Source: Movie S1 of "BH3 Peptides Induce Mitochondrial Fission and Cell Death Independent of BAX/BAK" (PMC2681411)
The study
The authors treat cultured mouse embryonic fibroblasts (MEFs), wild type or lacking both BAX and BAK (Bax−/−/Bak−/−), with peptides copied from the BH3 domains of BH3-only proteins. They test what these peptides do to cell survival, cytochrome c location, mitochondrial membrane potential and mitochondrial shape.

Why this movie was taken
It is a baseline recording of Bax−/−/Bak−/− MEFs under normal culture conditions, with no peptide mentioned, for comparison with wild-type MEFs and with peptide-treated cells in the other movies. Mitochondria are labelled with the red fluorescent dye MitoTracker Red (CMXRos, 50 nM in the paper's related figure). Single panel, 12 frames. The methods describe live imaging on a spinning disc confocal with a 100× objective in a 37°C CO2 chamber. The frame interval for this movie is not stated (related figure series used 1 min intervals), and no clock or scale bar is visible in the first and last frames.

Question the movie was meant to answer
What do the shape, arrangement and movement of mitochondria look like over time in cells without BAX and BAK under normal culture conditions?

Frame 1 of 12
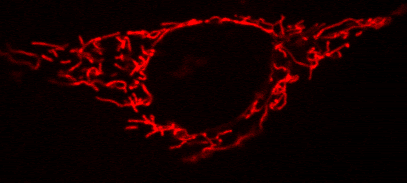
This is a single mouse fibroblast lacking BAX and BAK, the proteins that normally permeabilise the outer mitochondrial membrane during apoptosis and release cytochrome c. Healthy fibroblast mitochondria are remodelled continually: mitofusins and OPA1 fuse them, DRP1 divides them, and motors carry them mainly along microtubules. Other work also gives BAX and BAK a role outside apoptosis, in promoting mitofusin-2-dependent fusion, so their loss could shift the network toward shorter pieces even without a death signal. This untreated recording sets the baseline for shape and motion.

At the start, the mitochondria form a mixed population rather than one continuous net: long, curved tubules and a few loops and branched clusters lie among many short, separate rods, especially in the cytoplasm to one side of the nucleus. They crowd around the unlabelled nucleus and extend into both tapering ends of the cell, some lying along its long axis, as expected if microtubules guide them. MitoTracker CMXRos enters according to membrane potential, so its strong, crisp labelling suggests they were polarised when loaded. Nothing resembles wholesale collapse into swollen spheres. Some apparent breaks may be tubules leaving the thin confocal section, so one frame cannot establish fragmentation or reveal the balance of fusion and fission.

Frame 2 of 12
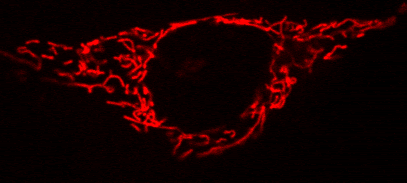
The mitochondria are actively rearranging within an otherwise steady cell: the nucleus and both tapering ends stay nearly in place while individual tubules bend, shift and regroup, so movement of the whole cell cannot account for it. Beside the nucleus, two branched clusters that were separated by a gap now meet in a compact tangle with small loops. Just above it, an arched mitochondrion that had looked separate now appears continuous with a long tubule leading toward the cell's end. Motor-driven transport probably brought these organelles together, and the new continuity could be fusion, though overlap or a shift in depth would look the same without a test of matrix mixing.

Short rods persist nearby, and the branched group beneath the nucleus now appears as more separate curved pieces, so there is no clear net shift toward fusion or fission. Labelling stays crisp, with no swelling, but CMXRos is partly retained after loading, so this only weakly argues for sustained potential.

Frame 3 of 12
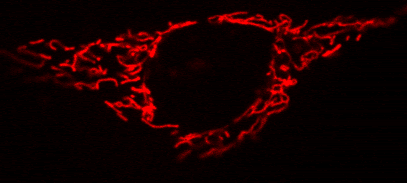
The network keeps exchanging connections without drifting toward either extreme, which suits a cell whose transport still runs, and probably its fusion and fission too, without BAX and BAK. The arched mitochondrion keeps its shape and stays continuous with the inner part of the long tubule it joined, even as the pair shifts outward along the cell. A link that survives this movement is more likely a real connection than a chance crossing, although only the outer part of the tubule fades, probably by leaving the focal plane.

Farther toward the tapering end, separate clumps now look like one bent, nearly continuous chain, while the tubule over the top of the nucleus shows a gap. Below the nucleus, a thick curved strand has opened into several slender ones, so it was probably a bundle. Motors pulling along different microtubules could produce this regrouping. The nucleus stays nearly in place, and the mitochondria remain slender rods and tubules, not swollen spheres.

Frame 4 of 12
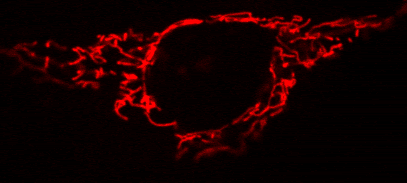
The mitochondria on the busier side of the nucleus rearrange substantially within one interval, showing that transport and bending remain vigorous without BAX and BAK. The arched mitochondrion is gone from the end of the long tubule, which now stops in a blunt, slightly blurred end, while a compact group of short, branched pieces lies closer to the nucleus. The arch may have divided off and been pulled inward, but it could also have left the focal plane; the interval is too coarse to follow it. Nearby, a straight rod seems to have curled into a hook, as if one part were held while another was pulled, probably by motors or tethers.

Toward the tapering end, the bent chain has resolved into separate angular pieces, so its continuity was brief or only apparent. Along the nuclear edge the opposite occurs: a thin strand now links the upper and lower clusters more clearly, and the gap over the top narrows. These opposing local changes still fit turnover better than progressive fragmentation, although fading of the outer strands beneath the nucleus suggests that some shifts are in depth.

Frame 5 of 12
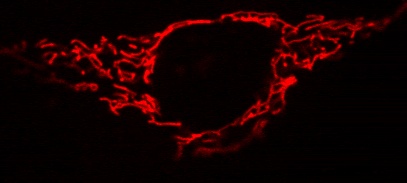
The mitochondria beside the nucleus undergo another broad rearrangement, and the thin strand that linked the upper and lower clusters along the nuclear edge is gone, leaving a clear gap. That link was therefore short-lived; it may have been cut by fission, pulled away by motors or moved out of focus. Meanwhile, the dense short pieces between the clusters give way to longer, curved tubules, and the hooked mitochondrion is replaced by a forked end that appears continuous with an arched tubule from the lower cluster. Fusion could create such a branch, but so could unbending or overlap.

On the opposite side of the nucleus, tubules form a clearer ladder with an open loop, and the strand over the top reaches the neighbouring cluster more continuously. One small ring appears toward the tapering end, probably a tubule curled on itself. Rings can accompany oxidative stress in other cells, but a single one among slender, crisply labelled tubules is weak evidence for it here.

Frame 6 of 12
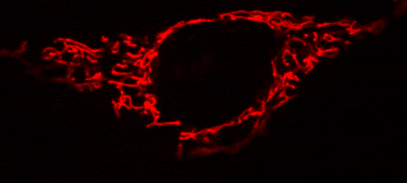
The mitochondria toward the tapering end regroup into long, roughly parallel tubules with a curled end, where angular pieces lay before. Alignment along shared microtubules, end-to-end fusion or rotation into the focal plane could each produce this, but it shows that extended tubules still form here without BAX and BAK. In the lower cluster, the arched tubule buckles into a sharp S-shaped bend as its forked end moves toward the nucleus. The two stay apparently continuous through this deformation, which favours a real branched mitochondrion over chance overlap.

Rods and a faint beaded strand partly refill the gap between upper and lower clusters. The small ring is no longer distinct, further weakening any reading of oxidative stress. Across the nucleus, the open loop gives way to short branches and hooks. The strand over the top and the straight rod at the lower nuclear edge barely move, so mobility varies by region, perhaps through confinement or tethering near the nucleus.

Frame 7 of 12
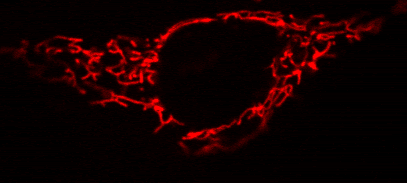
The branched mitochondrion in the lower cluster appears to have been pulled out straight: its S-shaped bend is gone, and a long tubule now runs from the perinuclear knot to a forked end reaching toward the cell's taper. With one end staying near the nucleus while the other extends outward, the likely cause is a kinesin-type pull along a microtubule against a tether. Its shaft, from knot to fork, is only about a tenth longer than the bent shaft was, as expected if one physically connected organelle unfolded. The arm beyond the fork has lengthened more, so the outer branches could include a neighbour.

Farther out, most of the long parallel tubules give way to shorter, angular and branched pieces, but the outermost one stays long and nearly straight. The alignment is thus lost only in part; fission, bending or loss of focus could explain it. Across the nucleus, slender strands below the former hooks now form a ladder of small closed loops, so apparent connectivity rises there as it falls elsewhere. The strand over the top again holds its position, but the rod at the lower nuclear edge has kinked, so it is less immobile than I suggested.

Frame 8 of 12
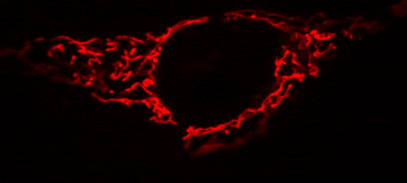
The long mitochondrion pulled toward the taper stays extended, so that stretch lasted into this interval, but its outer fork simplifies to a single bent end with a short side spur. Retraction of branches could do this, as could a neighbour sliding away or fission, so some of the earlier fork may not have belonged to it. At its nuclear end, the Y-shaped piece is drawn into a compact, looped tangle, and a thin strand again runs along the nuclear edge toward the upper cluster. Repeated linking and separation here suggests a favoured path, perhaps shared microtubules.

Over the top of the nucleus the gap between strands widens while the strand on its far side drops to about half its brightness, so mitochondria there have probably slipped partly out of the focal plane rather than divided. Across the nucleus, the ladder of small loops becomes intertwined tubules leading to one larger loop, so some rungs were probably crossings rather than fused junctions. Slender rods and tubules persist without BAX and BAK, with no net fragmentation.

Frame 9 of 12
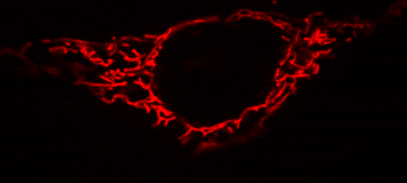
The long mitochondrion in the lower cluster appears to have lost its outward pull: the stretched tubule is now wavy, and its tip lies closer to the nucleus while its base stays at the perinuclear knot. Buckling without obvious loss of contour length suggests slack from motor release or an opposing inward force, probably dynein, rather than fission. A straight tubule now lies just above it, dimming toward the taper as if it dips out of focus. It could be a newcomer or a detached piece of the old one, so the tubule's identity is not certain.

Short rods gather into a compact row leading to the upper cluster, while angular pieces farther out now form a more continuous zigzag. Across the nucleus, the large loop gives way to elongated strands, some parallel, along the nuclear edge, and the gap over the top narrows again. Without BAX and BAK, the mitochondria still regroup reversibly, with no lasting trend toward fragments or swelling.

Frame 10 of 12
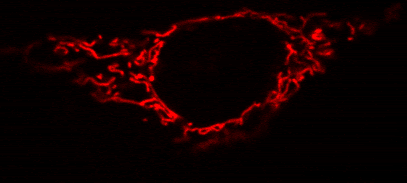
The long mitochondrion in the lower cluster is drawn nearly straight again, its waves gone while its base stays at the perinuclear knot. This recovery supports the earlier reading of slack in an intact tubule, with a motor probably re-engaging an outward track, although its outer end dims and may be dipping out of focus. The straight tubule above it is replaced by a curved one farther out, perhaps the same organelle buckled and moved.

The row of short rods breaks up into scattered pieces and a hooked tubule, while the zigzag beyond it becomes a longer, smoother bent tubule. Over the top of the nucleus the gap closes into an apparently continuous strand, yet that strand now separates from the mitochondria along the nuclear edge, and another gap opens beneath the nucleus. Gains and losses of continuity thus still coincide without BAX and BAK. One bright round body at the nuclear edge could be a short mitochondrion or a tubule seen end-on; alone, it does not indicate swelling.

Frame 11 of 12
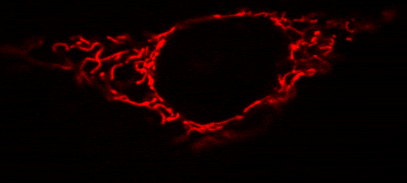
The mitochondria toward the taper converge into an X-shaped junction: the long bent tubule is replaced by curved and straight arms that meet at one point. Fusion could join them there, but tubules crossing on different microtubules would look the same, and several earlier connections in this cell came apart. Closer to the nucleus, scattered short pieces give way to curved tubules and a dense group with a small ring and a hooked tail, probably drawn together by motors. The round body at the nuclear edge is now lost among elongated bodies, which fits a short or end-on mitochondrion better than swelling.

The long mitochondrion in the lower cluster keeps its base but can be followed for only about three-quarters of its previous length; it bows slightly and ends in a small loop, with only haze where its dim outer end lay. The end may have curled back or sunk farther out of focus. Beneath the nucleus, the looped strand flattens into closely paired tubules and a break opens farther along it. Junctions and gaps thus still appear together without BAX and BAK.

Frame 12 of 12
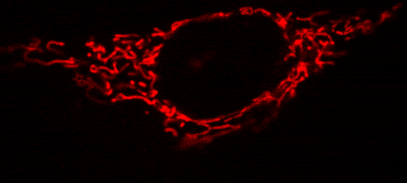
The view shifts in depth as much as the mitochondria move in this last interval: mitochondria in both tapering ends sharpen, strands beneath the nucleus return from haze, and a pair of faint patches within the nucleus brightens about threefold. Some apparent breaks and links here may therefore come from a changed focal plane. Toward the taper the X-shaped meeting point is replaced by short zigzag, Y-shaped and rod-like pieces, which could be crossing tubules separating, fission, or a different slice of the same group. The ring near the nucleus is gone and another, with a tail, lies farther out, so rings here look like transient curls. The long mitochondrion in the lower cluster keeps its base and most of its course; a faint arc trails outward from its tip, so it probably continues out of focus.

Beneath the nucleus the break closes into a nearly continuous strand with a branched tubule below, as a gap opens over the top. By now the nucleus has drifted about one-eighth of its own length since the start, with cell movement and stage drift not separable. In this one cell without BAX and BAK, mitochondria end as they began: mixed rods and tubules, vigorously regrouped, without progressive fragmentation or swelling. Whether fusion is slower than in wild type needs a matrix-mixing assay.

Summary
In fibroblasts generally, motors move mitochondria along microtubules, while mitofusins and OPA1 fuse them and DRP1 divides them. This cell lacks BAX and BAK; in other work BAX stimulates mitofusin-2-dependent fusion (PMC7136618). The interval is not stated, so times are frame numbers. At frame 1, short rods, longer tubules and branched clusters surround the nucleus and fill both tapering ends. In frames 2–5, mitochondria bend and regroup; apparent links form and vanish, and an arched mitochondrion joined to a tubule in frames 2–3 is gone from it at frame 4. By frame 6, a branched mitochondrion beside the nucleus has buckled. It appears straight at frame 7, wavy at frame 9 and nearly straight again at frame 10, probably through alternating pull and slack. The nucleus drifts steadily by about one-eighth of its length over the recording; cell movement and stage drift cannot be separated. The tapering ends and outer strands fade through frame 11 and partly recover at frame 12, which points to a changing depth of focus more than dye loss. In frames 10–12, gaps close in some regions and open in others, and an X-shaped meeting point seen at frame 11 is gone at frame 12. The population is still mixed, without progressive fragmentation or swelling. Crisp CMXRos labelling fits polarised mitochondria at loading, but the retained dye cannot prove sustained potential.

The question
The movie answers the question partly. In this cell without BAX and BAK, mitochondria are slender rods, tubules and branched groups, crowded around the nucleus and extending into both ends (frames 1 and 12). They move and rearrange vigorously throughout, most on the side toward one taper, while strands over the nucleus change less; the last change, frames 11–12, is partly a focal shift. Short pieces coexist with long tubules, so the arrangement is neither one continuous net nor uniformly fragmented. In the companion recordings, a wild-type cell also shows mixed rods, tubules and rings that keep regrouping, whereas a cell without BAX and BAK given Bid BH3 peptide ends with its tubules replaced by many separate round bodies, which does not happen here. One cell per condition, unstated intervals and different image sharpness do not allow a quantitative comparison with wild type. Apparent fusion and fission cannot be separated from crossing or focal shifts, and speeds cannot be calculated without time and distance scales.

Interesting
1. A long mitochondrion beside the nucleus straightens, buckles and re-extends while its base stays put (frames 6–10). Its shaft keeps nearly the same length as it unfolds between frames 6 and 7, which supports one organelle, although its outer arm lengthens more and may be a neighbour. It may be tethered at the base and pulled intermittently by motors. I am moderately confident in the shape change, but less in its continuous identity. Faster z-stacks with labelled microtubules, plus kinesin or dynein inhibition, would test this.

2. Strands along the top of the nucleus keep a similar course while those toward the taper regroup (frames 1–11): successive frames correlate at 0.76–0.87 over the nucleus and 0.43–0.56 in the busy region beside it. Confinement or tethering to the nuclear envelope or its surrounding cytoskeleton could slow them, though movement along a strand's own axis would be hard to see. The contrast is clear, the cause speculative. Tracking with a nuclear-envelope marker, then disrupting nucleus–cytoskeleton links, could separate these causes.

3. Faint patches persist within the nuclear outline in every frame, dimming through frame 11 and brightening again at frame 12. They stay at nearly the same place relative to the nucleus as it drifts, while nearby mitochondria rearrange within one interval. This favours something fixed to the nucleus, perhaps weak CMXRos binding in nucleoli, over freely moving mitochondria above or below it; mitochondria held in a nuclear fold remain possible. My confidence is moderate that they move with the nucleus and low about what they are. Z-stacks with nucleolar and mitochondrial protein markers would distinguish them.

